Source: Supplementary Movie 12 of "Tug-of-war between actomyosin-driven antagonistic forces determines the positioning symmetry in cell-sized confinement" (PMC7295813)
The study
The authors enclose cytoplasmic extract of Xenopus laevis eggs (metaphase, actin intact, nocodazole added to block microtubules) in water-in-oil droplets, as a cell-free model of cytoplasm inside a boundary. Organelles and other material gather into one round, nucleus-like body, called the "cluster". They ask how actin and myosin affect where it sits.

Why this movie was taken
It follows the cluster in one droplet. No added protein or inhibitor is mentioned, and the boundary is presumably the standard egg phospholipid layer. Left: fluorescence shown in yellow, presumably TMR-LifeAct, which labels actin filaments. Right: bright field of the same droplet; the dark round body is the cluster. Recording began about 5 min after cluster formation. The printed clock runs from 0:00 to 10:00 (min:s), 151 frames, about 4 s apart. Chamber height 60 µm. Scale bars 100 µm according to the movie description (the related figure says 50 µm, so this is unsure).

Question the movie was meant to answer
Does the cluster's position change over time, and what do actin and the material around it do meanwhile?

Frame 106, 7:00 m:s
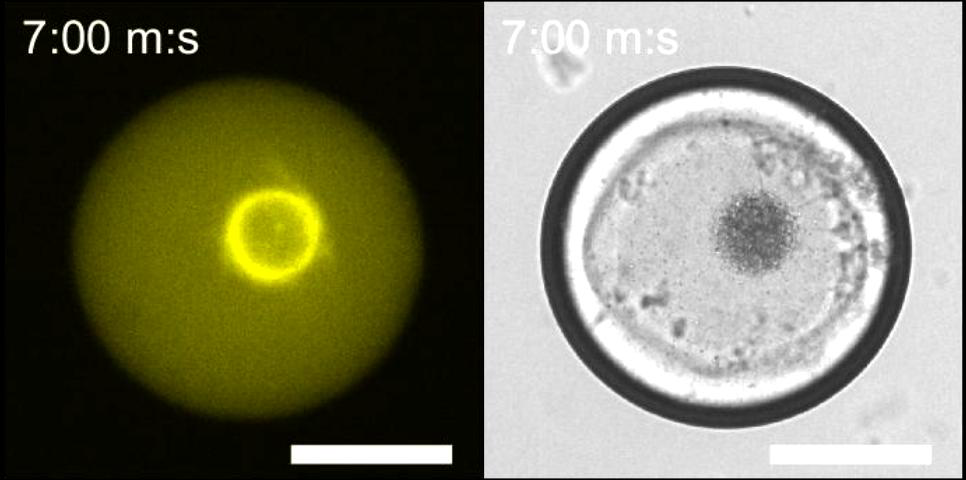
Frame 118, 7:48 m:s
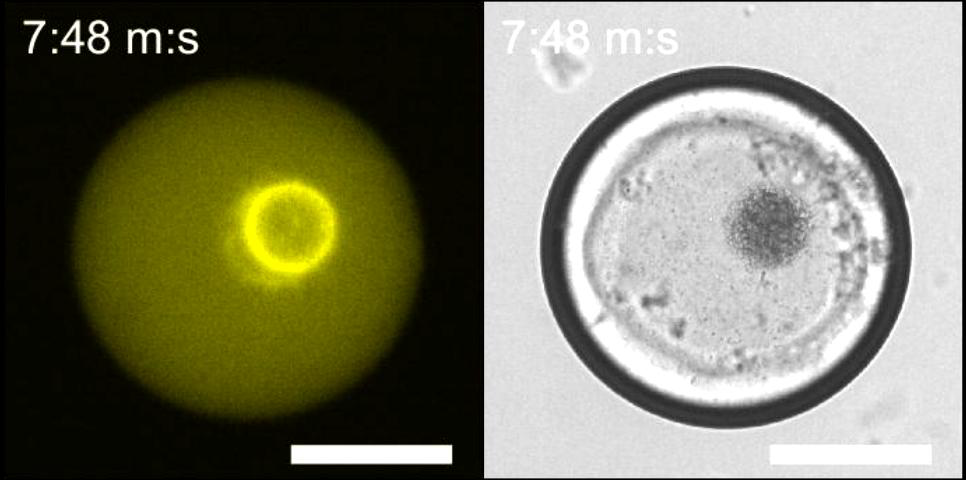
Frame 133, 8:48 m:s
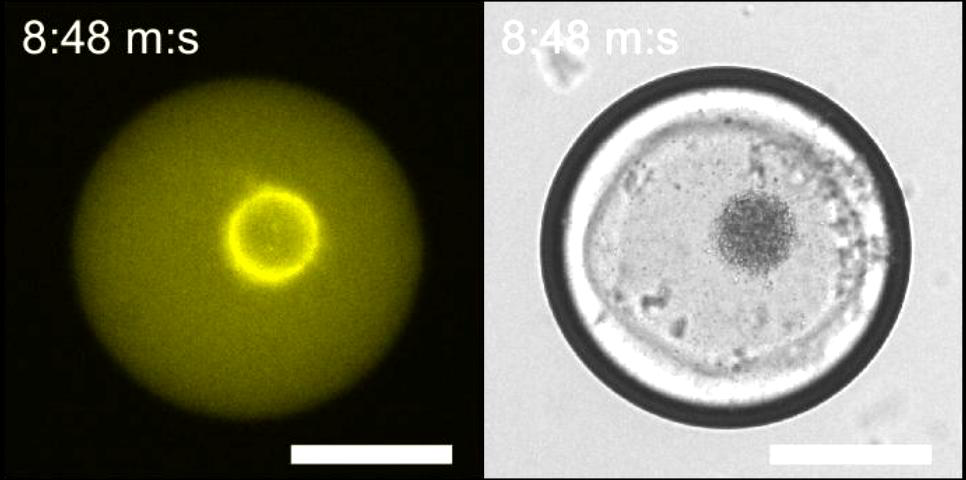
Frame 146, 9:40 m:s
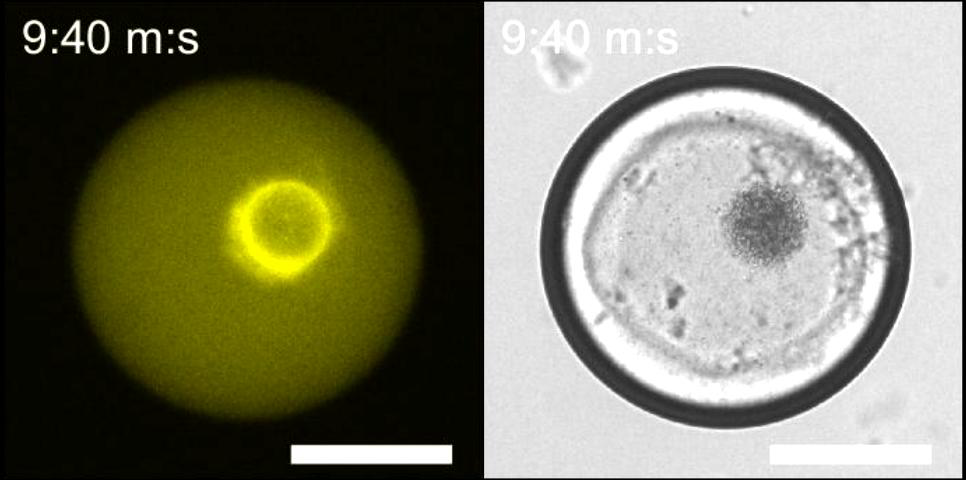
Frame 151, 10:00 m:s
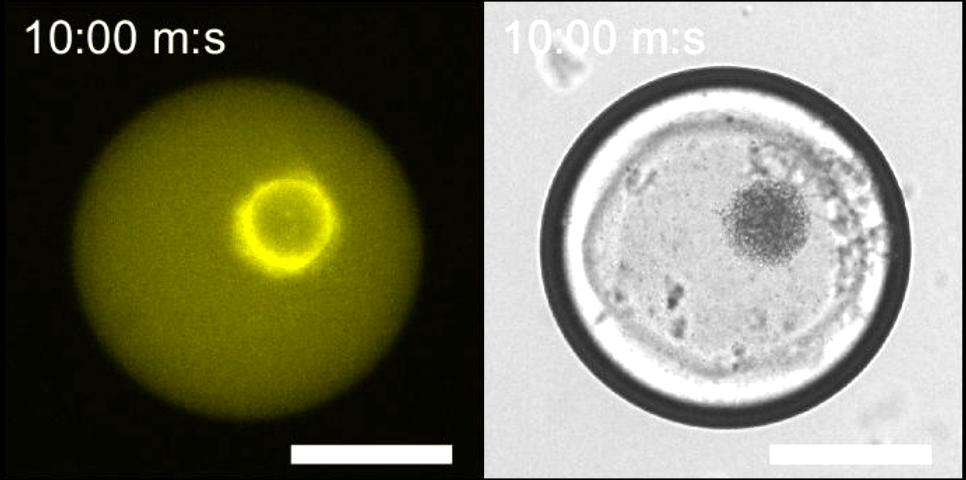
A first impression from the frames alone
The wave clock keeps time while the cluster's response is delayed and weak. Seen: boundary-side waves recur about every 90 s throughout. The wave that begins near 7:48 reaches the shell by about 8:04-8:08. The cluster then mostly slides sideways and creeps until about 8:28, reaching its usual inward speed only near 8:40, after a clearer spur forms. Inference: the wave rhythm is probably generated in the bulk or at the boundary and does not need cluster motion, so the cluster is a follower with a variable mechanical load. This separates an actin timer from the mechanical output, which regular cycles alone cannot do.

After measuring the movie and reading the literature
One late wave, one slow cluster response
In one droplet of frog-egg cytoplasm, an actin wave arrived on schedule but the round organelle cluster was slow to start its inward swing (1 of 6 complete swings), and after the next wave no inward movement was seen before the movie ended.

What cannot be shown comes first. No movie holds the cluster still or removes it, and only one droplet oscillates, so the claim that the wave clock runs independently of the cluster is untested here. In this droplet, waves and cluster stay phase-locked.

What is seen is narrower. Actin haze on the upper-right side, between cluster and nearer boundary, peaks seven times with a mean interval of 91.3 s, SD 2.4 s. A fixed spot gives the same rhythm. The flagged wave came 88 s after the last, so it was not late along this path. Lower-right and top measurements are less regular, and the claim does not extend to them.

The cluster's answer was slow in 1 of 6 complete inward strokes. It began inward, crept with a sideways component until about 8:28, reached ordinary speed near 8:40 and peaked at 8:48. Half of the stroke took 48 s against 28-44 s, on the least straight path of six. It was not weak in peak speed, and it turned on schedule. Nor is there a progressive delay, because the preceding stroke was the quickest. Speed at wave arrival does decline over the later cycles, and after wave seven no inward motion is seen, but only 14 s of movie remain.

The cause is open. Near-side actin loses its excess over far-side actin as the response declines (7 of 7 waves in order), and the sign survives five ring definitions. But both quantities drift together, detrending removes or reverses the far-haze relation in some definitions, and correcting for cluster growth makes the near wave about 25% lower than at the start. A weaker effective wave is therefore a live alternative, as are tethers to debris, which are seen in slow and normal cycles alike.

Movie 2 gives indirect support for an independent clock: waves continue at 65-73 s around a roughly central but wandering cluster. The paper reports similar periods under several perturbations, though its fitted periods, about 46 s, are half of the 91 s here; Supp. Fig. 11 shows waves about 1.5 min apart.

The source paper plots this trace in Fig. 4b, kink included, and its model already assumes boundary waves opposed by variable bridges. What is left is a per-cycle alignment in one droplet. The coincidence of outward strokes with far-side actin (6 of 6) is a lead only, since it depends on the ring chosen.

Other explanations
1. Bridges or tethers restrain the cluster (about 35%, may coexist). For: strands and a stalk to the upper debris, frames 134-143; in the paper's laser cut the cluster moves back to the centre. Against: strands and an upper stalk also in normal cycles; clearest stalk comes as the stroke recovers; tension not measurable.
2. The flagged wave was weaker on the cluster's path (about 35% as a contributor; this would partly refute the finding). For: about 25% lower than cycle 1 after growth correction (0.198 against 0.265); a fixed spot on the right reads 0.129 against 0.156-0.237 in earlier cycles, though cluster glow contaminates it. Against: fixed-ring upper-right peak 0.275 against 0.27-0.30.
3. The wave was late: not supported in the upper right (interval 88 s).
4. Tracking, drift or focus artefact (under 5%): two trackers agree; Fig. 4b has the same kink.
5. Mechanical feedback from the cluster helps set the clock (about 15%): not excluded; waves and cluster stay phase-locked.

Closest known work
PMC7295813 (source, opened): nearest. Same droplet, same trace, same idea of a boundary wave clock with variable bridge load. Left as new: only the per-cycle alignment of waves with this cluster, and the slow start in 1 of 6 strokes despite an on-time wave.
PMC13639344 (2026 review of this tug-of-war work, passages opened): near-side waves absorbed by an off-centre cluster, far-side waves cross the droplet. Same near/far asymmetry; no slow stroke in the passages read.
PMC7173961 (opened by keyword): related droplets; the keywords for waves and oscillation hit only the reference list.
PMC5783953 (opening of abstract only): theory of oscillating actomyosin with turnover; no cluster.

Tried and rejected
Late wave: not supported in the upper right. Drift, bleaching or tracking artefact: rejected. Progressive delay: withdrawn, cycle 5 is the quickest. "Near wave undiminished": withdrawn after growth correction. Linear haze-vector model: fails for the late surge, and sideways velocity correlates with it at no better than -0.54. Movies 10 and 11: no countable waves. Movie 14: viewed only, 10 s frames.

